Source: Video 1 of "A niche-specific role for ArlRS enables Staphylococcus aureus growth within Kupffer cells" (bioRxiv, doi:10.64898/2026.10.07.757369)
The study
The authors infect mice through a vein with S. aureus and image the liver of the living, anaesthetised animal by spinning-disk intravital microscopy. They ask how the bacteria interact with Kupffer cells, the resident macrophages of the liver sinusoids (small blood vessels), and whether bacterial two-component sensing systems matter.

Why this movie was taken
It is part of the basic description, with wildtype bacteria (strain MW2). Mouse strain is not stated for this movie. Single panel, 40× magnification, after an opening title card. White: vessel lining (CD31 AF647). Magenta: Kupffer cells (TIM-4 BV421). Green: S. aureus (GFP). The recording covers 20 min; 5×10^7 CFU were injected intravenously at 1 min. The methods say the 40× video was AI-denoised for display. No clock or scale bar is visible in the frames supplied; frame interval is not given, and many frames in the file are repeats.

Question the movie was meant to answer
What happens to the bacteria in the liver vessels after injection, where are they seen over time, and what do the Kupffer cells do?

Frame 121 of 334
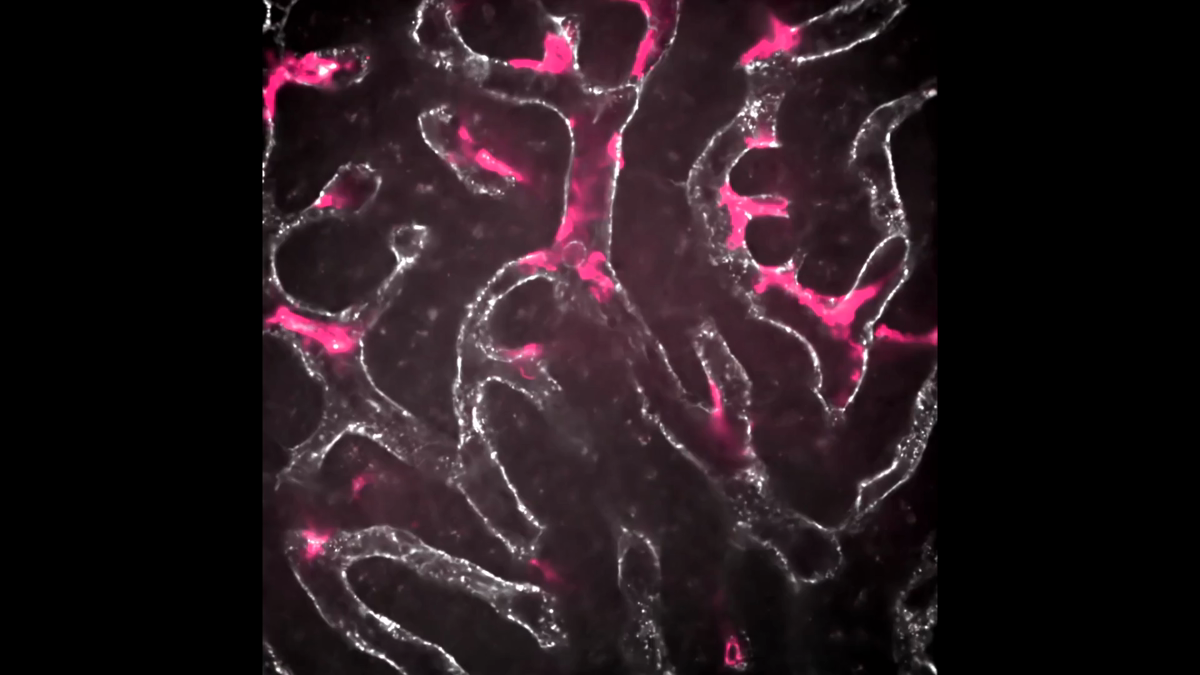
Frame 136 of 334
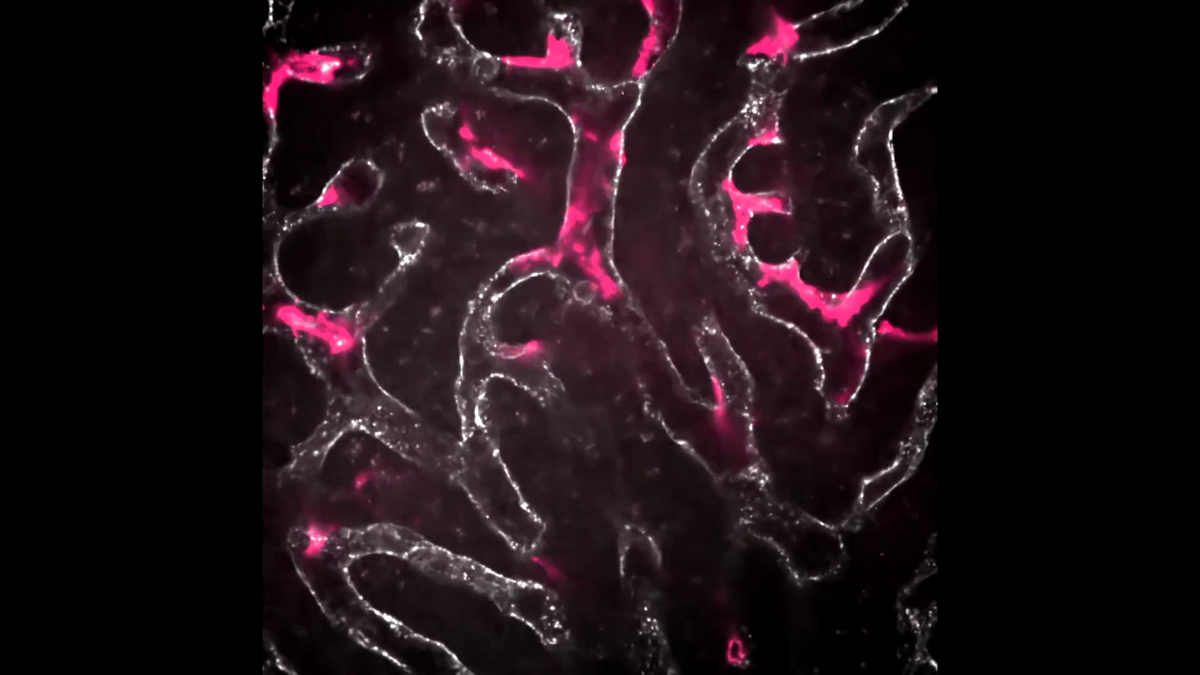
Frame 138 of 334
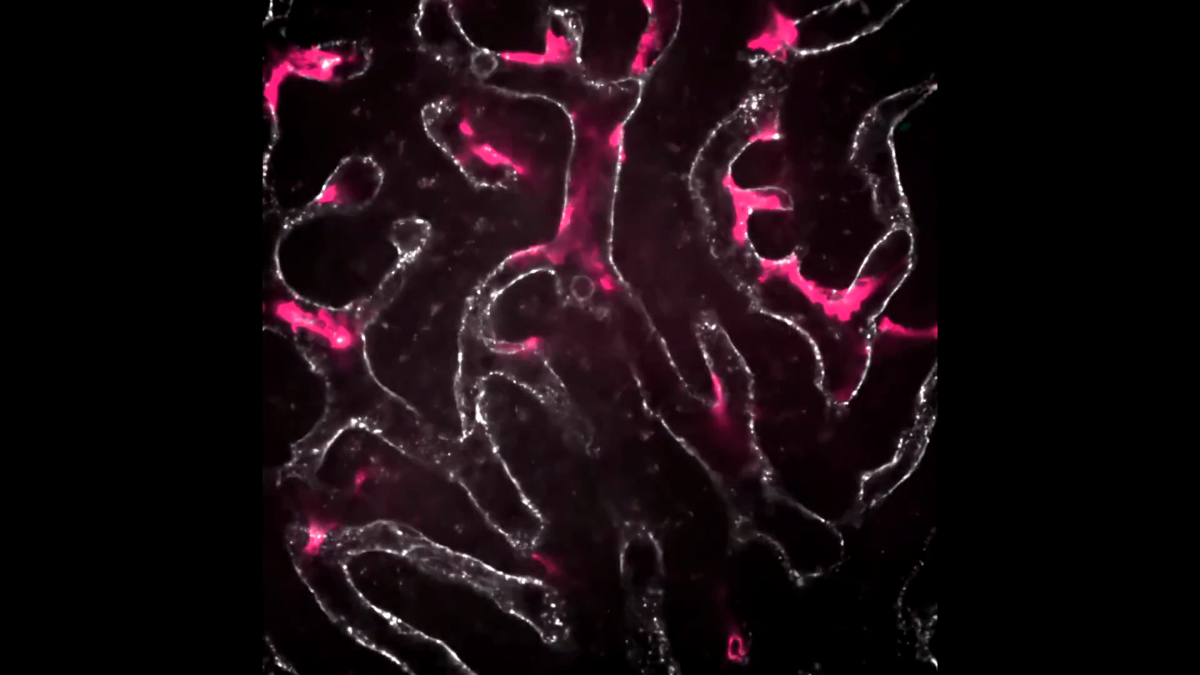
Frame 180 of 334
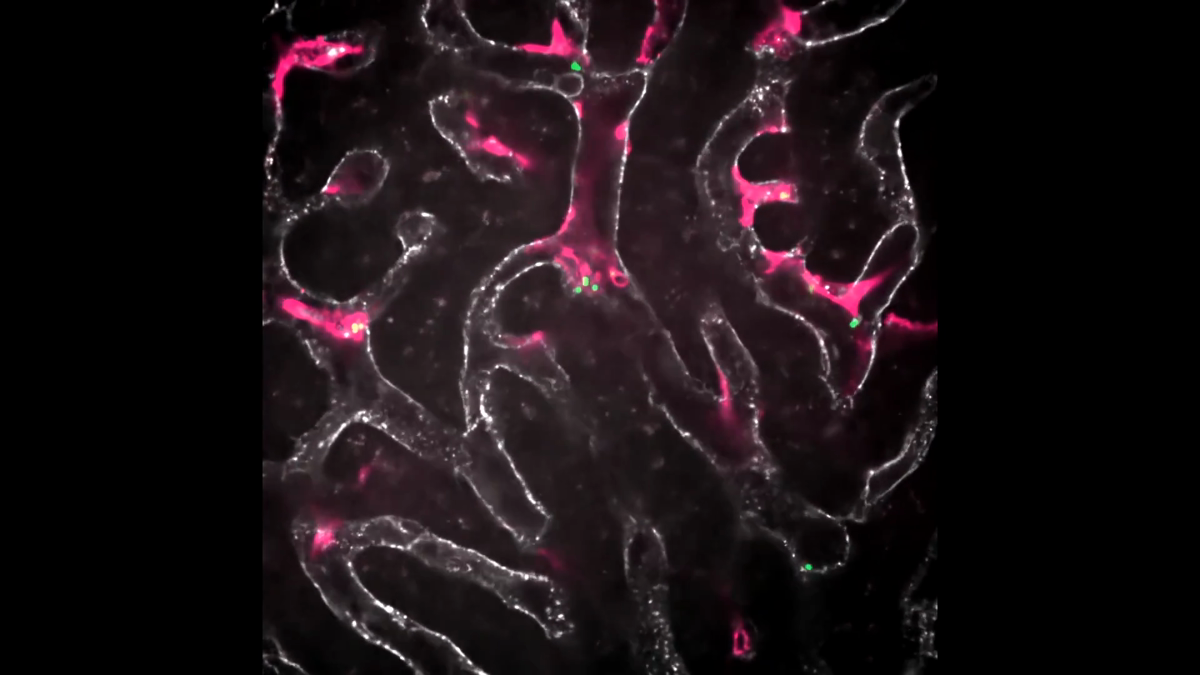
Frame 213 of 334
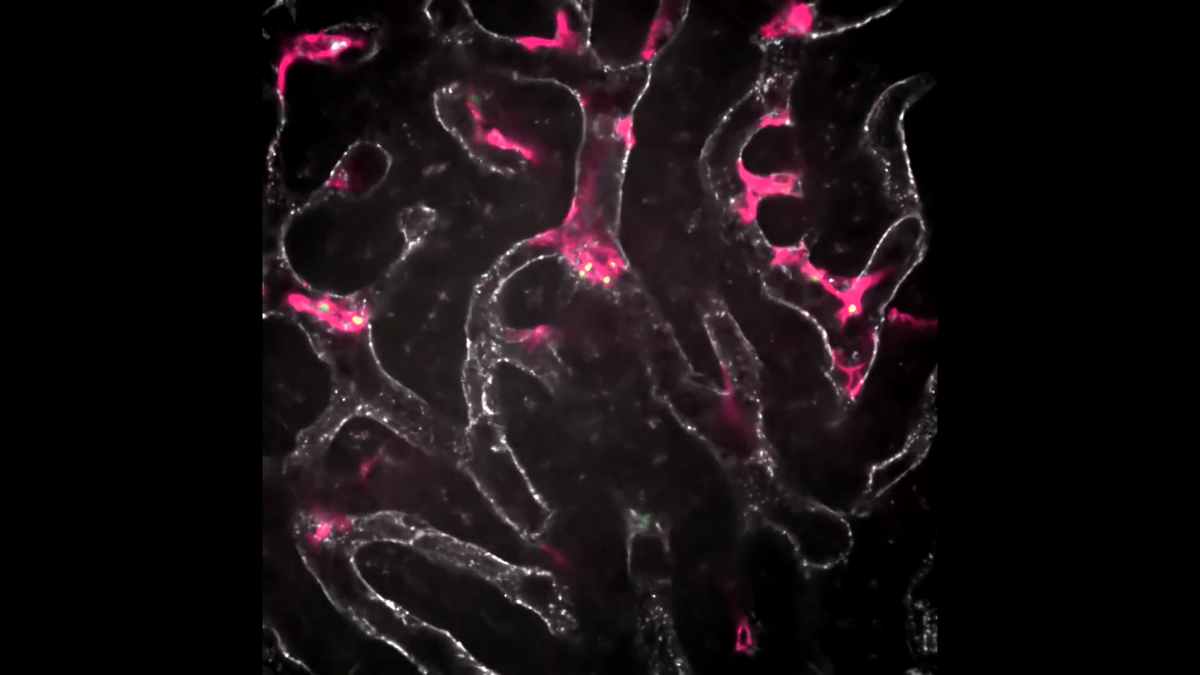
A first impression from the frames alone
Bacteria are enclosed away from the cell body, then drawn in. Seen: a GFP cluster first lies off the cell. By about 153 it sits in a small TIM-4-positive pocket apparently separate from the main outline, and by 172 it lies at the body margin. Known: phagocytes can capture particles with filopodia or thin extensions and retract them. Inference: the Kupffer cell may fish in the lumen with processes too thin, or too far out of plane, to resolve, which would give it a larger capture radius than its visible body. The pocket may be joined to the cell above or below this plane.

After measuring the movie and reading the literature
Liver macrophage flap wraps bacteria and draws back
In one event, a clump of bacteria stops in a liver blood vessel just off a macrophage, is wrapped by a fold that is joined to that cell, and ends up at the cell edge; the paper already says these cells catch bacteria with protrusions.

Kupffer cells sit in the liver's small vessels and remove bacteria from passing blood. The first reader saw a cluster of S. aureus enclosed in a pocket apart from a Kupffer cell and then drawn in, and proposed fishing by processes too thin to see. What that proposal needs, depth and a membrane or actin marker with inhibition, is absent here, so mechanism is untested.

The event is real, but the pocket is not separate. A cluster is complete at frame 145, 7-11 px from the visible cell at three thresholds. By 148 faint TIM-4 signal already nearly reaches it, and by 151 a flap wraps it that is joined to the arm at almost the brightness of the cell. The cluster stays within about 3 px until 153, then moves about 12 px to the original cell edge by 175, while four stretches of vessel wall move less than 1 px and stay sharp. Drift and simple refocusing do not explain this.

How general is it? Four landings were tracked in this movie, chosen by eye. Three show wrapping and approach to the early cell edge. In the fourth, at the central junction, the cluster moved away from that edge and the cell advanced to it. Only two began with a gap of at least 5 px at every threshold, and only the indexed one had both gap and approach. Other clusters appear 40 px or more from any Kupffer cell signal, so being off the cell does not alone imply an unseen tether. Videos 2-4 are at 10x and cannot test it.

The best explanation is capture by a process attached to the cell, which then shortens. Who held the cluster in the first two distinct frames is open: out-of-plane cell surface, a thin process, or a CD31-positive blood element. A larger capture radius is not shown.

The paper makes the main point, citing this movie: Kupffer cells extend membrane protrusions into the lumen to catch S. aureus. Figures 1-3 and Supplementary Figure 1 show an end frame, capture counts and later clusters, with no tracking of a landing. Earlier liver imaging reports that Kupffer cell protrusions hold circulating aggregates, then take them up over minutes, and that colchicine abolishes this. Cultured macrophages hold bacteria by filopodia before a sheet advances. What remains is a track of one event: an ordinary finding, of interest only if fast volumetric imaging resolves the brief hold.

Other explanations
1. The cluster landed on Kupffer cell surface just above or below the plane, and cell movement or tilt then brought it into view. For: brightens from 142 to 145 near the same place, single plane, gap closes within two distinct frames, whole-field focus score falls. Against: local wall sharpness is steady and walls move under 1 px while the cluster moves ~12 px; that rejects a simple refocus, not an out-of-plane part of the cell. About 0.4 for the first seconds.
2. First held by a CD31-positive blood element (platelet or leukocyte). For: grey material with the cluster at 148-151 and beside the moving tip cluster at 177-180. Against: colours overlap in RGB and cannot be unmixed. About 0.15.
3. Cell body spreads over a still cluster rather than drawing it in. It fits the central landing. Against in the index event: the cluster itself moves relative to walls and to a fixed edge. About 0.1.
4. GFP bleed or denoiser invents the pocket. Against: the ring is almost absent round the equally bright cluster at 145 and then persists. About 0.05.
5. Lateral drift: rejected, under 0.03.
6. Detached pocket fishing at a distance: about 0.03, since it is connected.

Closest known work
Nearest: PMC9525399 (opened in part). Intravital two-photon mouse liver: Kupffer cells form motile protrusions into the sinusoid; circulating aggregates are 'attacked and held by the protrusions' and taken up over several minutes; colchicine abolishes protrusions and most capture. Same: lumenal process captures, then slow uptake. Differs: nanospheres and LPS, not S. aureus; no stand-off or inward track in passages read. Left as new: only a pixel-level track of one S. aureus event.
PMC13722319 (opened in part): review stating that Kupffer cells extend processes into the lumen to intercept microbes.
PMC3791455 (opened in part): cultured macrophages hold surface-bound E. coli by filopodia, then advance a lamellipodium; notes prior reports of filopodia pulling targets to the cell body, and saw no such pulling for its surface-bound bacteria. In vitro, without blood flow.
PMC6783440 (opened in part): Kupffer cells capture and internalise fungi; no process described in passages read.
PMC1913848 (filopodia as phagocytic tentacles): not in the open collection; known only through PMC3791455.

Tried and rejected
Came out against: separate pocket (connected from 151); the central landing, which moved away from its early edge while the cell advanced; the upper right landing, which started 1-3 px from the cell, so no stand-off; the tip landing, whose gap was 4-6 px and whose distance rose before falling.
Rejected: lateral drift; local refocus (wall sharpness steady).
Inconclusive: isolating CD31 to test a platelet holder. Clusters far from any TIM-4 signal also appear, e.g. frames 145, 177, 180, 225, 330 at 40 px or more by threshold 60 (330 is 39.6), so a cluster off a Kupffer cell is not by itself proof of an unseen process; how long they stayed was not measured.
Technical: first crop missed; first script failed; simple threshold lost the cluster as it turned yellow, so it was retracked. Videos 2-4 too coarse. Search for the filopodial-tentacle paper gave nothing useful; no platelet paper opened.

